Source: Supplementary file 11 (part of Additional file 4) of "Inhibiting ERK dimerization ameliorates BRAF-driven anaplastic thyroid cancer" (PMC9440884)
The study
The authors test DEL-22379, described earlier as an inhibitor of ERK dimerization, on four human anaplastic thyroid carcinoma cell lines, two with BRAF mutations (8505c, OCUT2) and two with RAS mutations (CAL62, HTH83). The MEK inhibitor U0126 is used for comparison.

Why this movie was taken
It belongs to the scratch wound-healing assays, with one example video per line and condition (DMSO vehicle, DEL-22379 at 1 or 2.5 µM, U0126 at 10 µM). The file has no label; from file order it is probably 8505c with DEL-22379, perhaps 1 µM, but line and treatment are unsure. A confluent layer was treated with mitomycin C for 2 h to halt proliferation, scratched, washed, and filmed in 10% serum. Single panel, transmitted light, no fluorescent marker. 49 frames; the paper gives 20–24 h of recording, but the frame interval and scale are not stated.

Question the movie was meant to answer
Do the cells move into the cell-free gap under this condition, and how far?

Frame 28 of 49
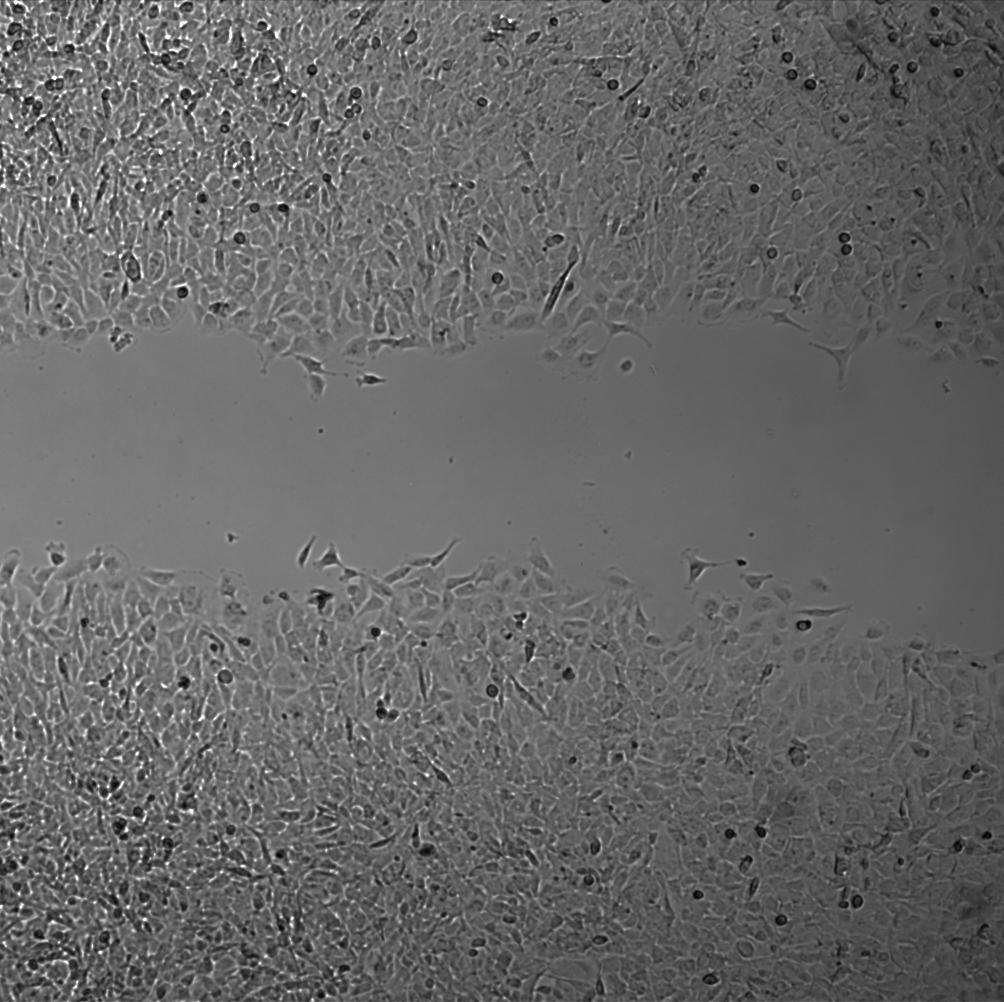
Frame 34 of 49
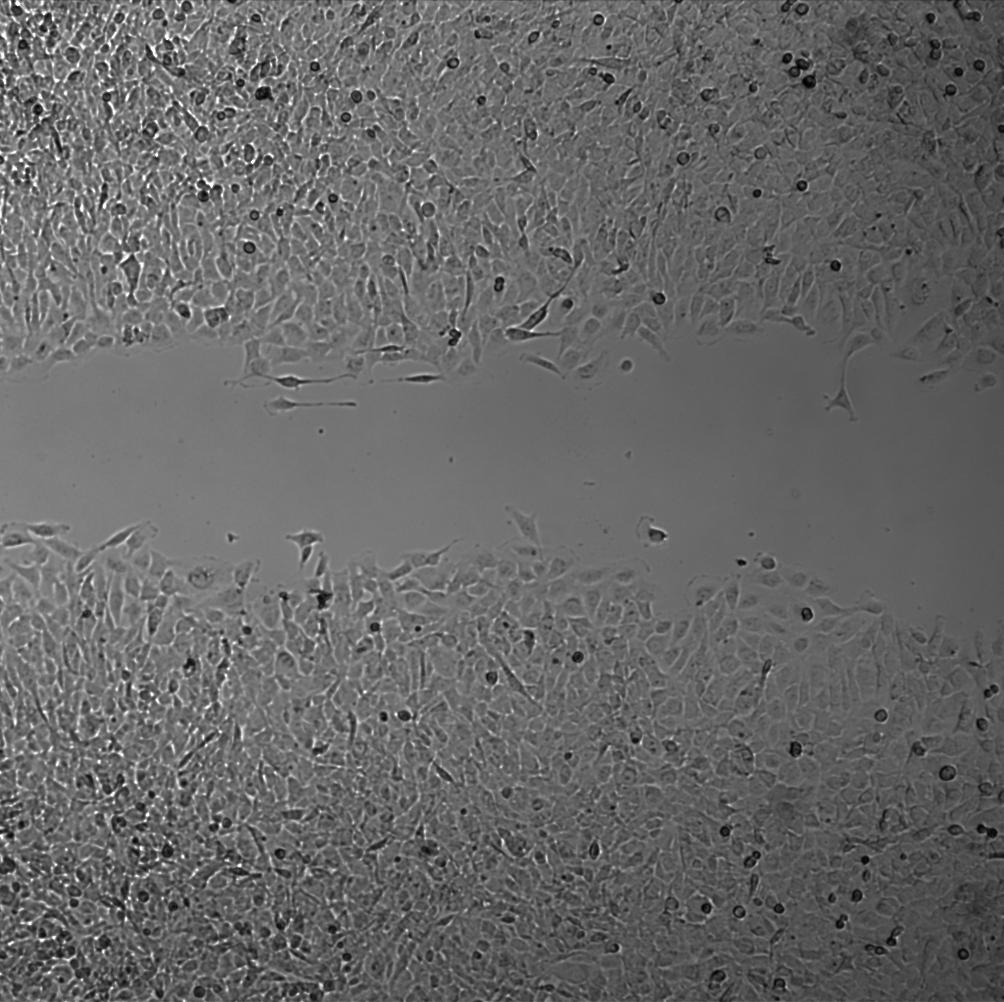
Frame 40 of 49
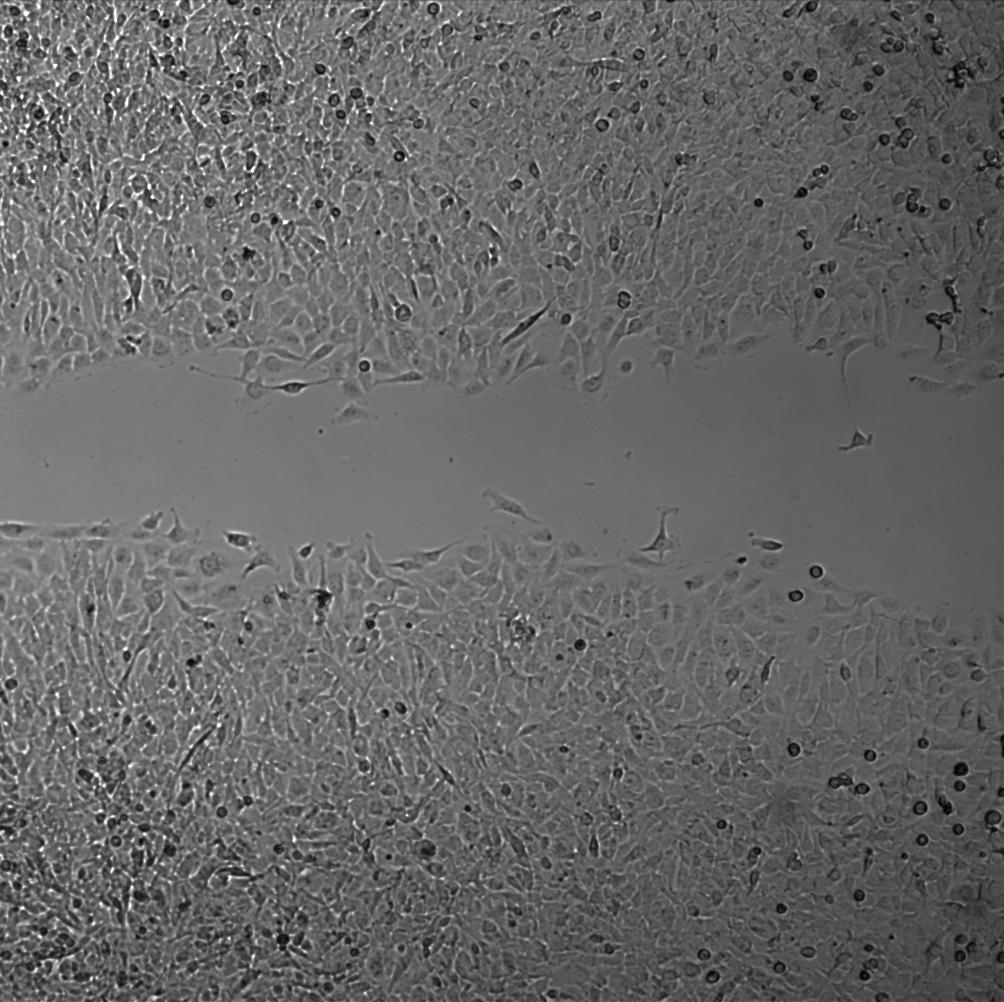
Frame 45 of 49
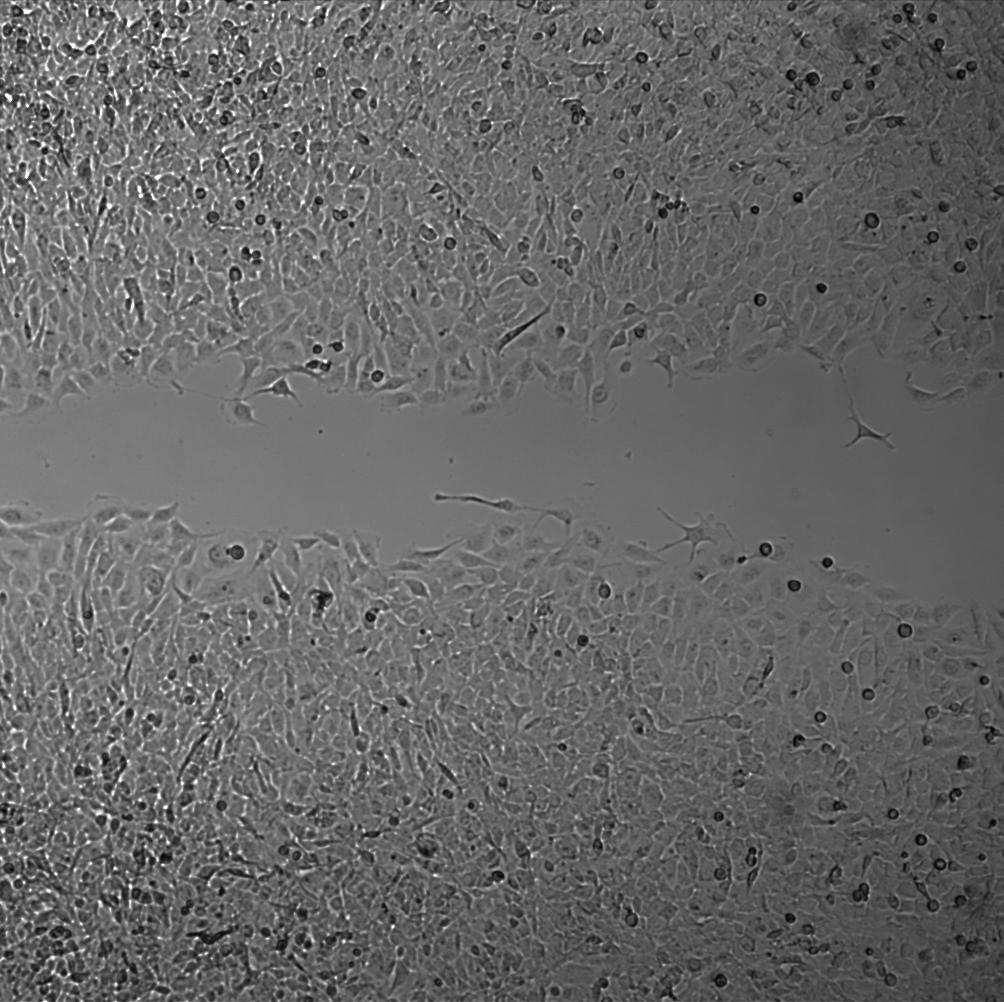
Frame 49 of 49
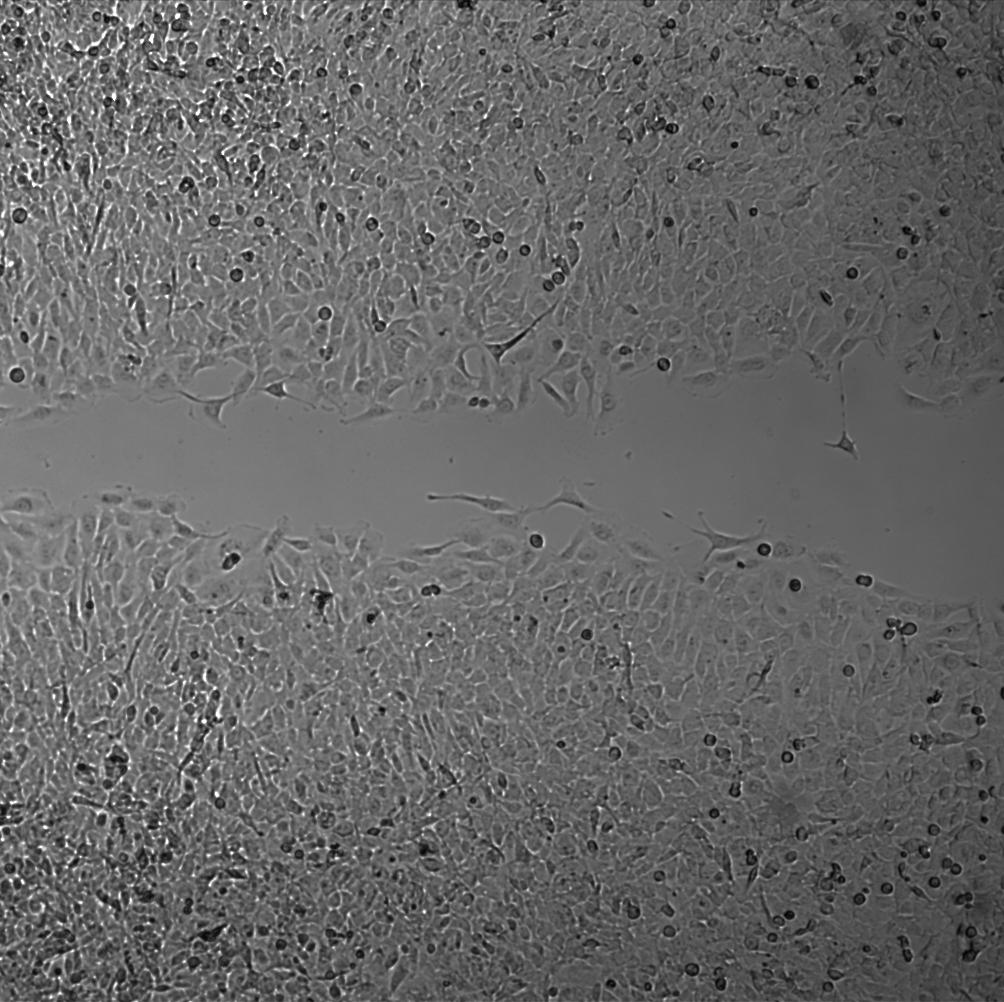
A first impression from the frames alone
Free cells lie parallel to the wound while sheet cells lie across it, possibly guided by scratch tracks. Seen: at about frames 31-38 the detached spindles below the upper lobe lie almost exactly parallel to the margin, and at frames 42-49 the long spindle ahead of the lower front does the same. The rows behind both edges point toward the gap. In the first frames the scrape remnants near the lower margin also lie in rows parallel to the wound. Established: mesenchymal cells follow grooves and matrix strips by contact guidance. Inference: the notes explain the sideways sliding by loss of crowding, but pipette-tip grooves or remaining matrix lines could steer lone cells along the wound, with sheet pressure or contact inhibition overriding that cue. This could make the apparent loss of direction an artefact of scratching.

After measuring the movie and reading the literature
Few lone cells lie along the scratch
One truly free thyroid cancer cell in this movie, with two attached neighbours, lay along the wound for several frames, but most lone cells here and in three companion movies swing through other directions, so steering by scratch grooves is not shown.

The decisive tests, an insert-made gap and imaging of the scratched plastic, cannot be run on these movies. So the cause of any alignment is untested.

The reader noticed that cells ahead of a closing thyroid carcinoma sheet lie along the wound while sheet cells lie across it, and proposed that scratch grooves guide the lone ones. The sheet half holds: axes from about 50 px behind both edges are mostly 73-90 degrees from the wound line by frames 31-43, with low coherence. Companions agree, weakly in file 13's upper half.

The lone-cell half holds for one episode. Below the upper lobe, free spindle A turns from across to parallel and slides left and right along one row, frames 31-38. Of its two parallel neighbours, one is bridged to the sheet and the other soon touches it. The lower spindle is tethered and its axis rotates from 50 to 10-15 degrees. E and D swing through all angles; H holds about -52 degrees. In all, 4 of 7 main-movie cells are within 30 degrees, against one third by chance (p about 0.17).

My first companion count included debris and is withdrawn. Re-tracked by hand-picked seeds, 6 of 11 companion tracks have a median within 30 degrees, but only 1 of 11 stays there throughout; 9 of 11 also point more than 60 degrees away at some time, often after rounding up. Pooled, 10 of 18 gives a mild parallel excess (p about 0.04; about 0.08 if two tracks are one cell). This counts against pure randomness; it also counts against firm guidance, because most cells do not keep the axis.

The groove test is mixed. Line strength under A is ordinary, but its horizontal bias is at the 94th percentile of empty plastic, C's at the 91st and F's at the 1st; compression blocks could contribute. Sheet cells covering the visible scrape lines stand 72-83 degrees across them from frame 26, although at frames 18-22 the weak signal in that window, still partly gap, was nearer parallel.

Literature keeps the idea open: pipettes leave parallel grooves of about 160 nm and fibroblasts follow 100 nm grooves.

Best reading, an inference: a cell leaving the lobe glides briefly along the edge or its own trail, then reorients. Grooves may bias lone cells slightly, but are not shown to. The source paper plots only closed area, and groove formation by scratching is already in print. The finding is an ordinary local episode with a known caveat.

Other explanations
1. Grooves or matrix lines steer lone cells: about 20%. For: points a-e above; pipette scratching leaves parallel grooves of ~160 nm relief and fibroblasts follow 100 nm grooves. Against: E, D, H and 9 of 11 companion tracks point elsewhere at times; no discrete line seen under A, C or F; cells over visible lines stand across. Such relief could be invisible here.

2. Free-boundary or neighbour alignment of A, B and C with the locally flat lobe: compatible with the best explanation and not separable, because edge, scratch and wound axes coincide.

3. Chance plus selection of memorable cells: about 15% alone. Main p 0.17 with post hoc choice; scrape debris in rows inflated the automatic count to 15 of 19.

4. Drift or compression. Rejected for the cells (drift <=0.2 px, high contrast). For the substrate filter compression is a real limit: block edges favour 0/90 deg, and the 0/90 ratio at A and C is only at the 85th and 81st percentiles.

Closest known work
Nearest, PMC6718675 (opened): AFM shows pipette scratches raise relief from 40 to 160 nm with grooves parallel to the scratch, judged no impediment to closure. Same: the proposed cause. Differs: cell axes not part of those passages. Left as new: only whether such grooves turn detached cells, which these movies do not show.
PMC2995739 (opened): periodontal ligament fibroblasts elongate and migrate along 100 nm grooves; cites alignment down to 35 nm. Same: contact guidance at that depth. Differs: engineered grooves, no wound.
PMC11032384 (opened): matrix in the scratch path is undefined and may remain in part. Same: the caveat. Differs: no lone-cell axis in the passages read.
PMC7996888 (opened): edge cells move toward the gap; without external guidance cells move randomly. Same: free versus cohesive contrast. Differs: glioma edge pseudo-particles.
PMC6589087 (opened): collision repulsion depends on EphB2/ERK in fibrosarcoma cells. Same: contact redirects mesenchymal cells. Differs: heterotypic collisions.
PMC10709656 (opened): only references matched; not used.
PMC4509518 (not opened; abstract): contact inhibition of locomotion.

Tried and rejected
Withdrawn from my first version: 'lone cells in companions are random, 11 of 30' and 'file 13 has the least parallel cells, mean 46 deg'. A gallery showed many of those 30 objects were debris, fragments or duplicates; 11 usable tracks replaced them. Also withdrawn: 'nothing unusual beneath A', since the directional ratio is high there. Automatic free-object counts are contaminated by scrape debris. Automatic seeds for A and B jumped to a speck or to each other; A's late frames were read from the strip. The frames 1-24 median showed a weak horizontal response at A but includes the arriving front. Treatment not inferred: files unlabelled. Track medians understate swinging, and frames within a track are not independent.

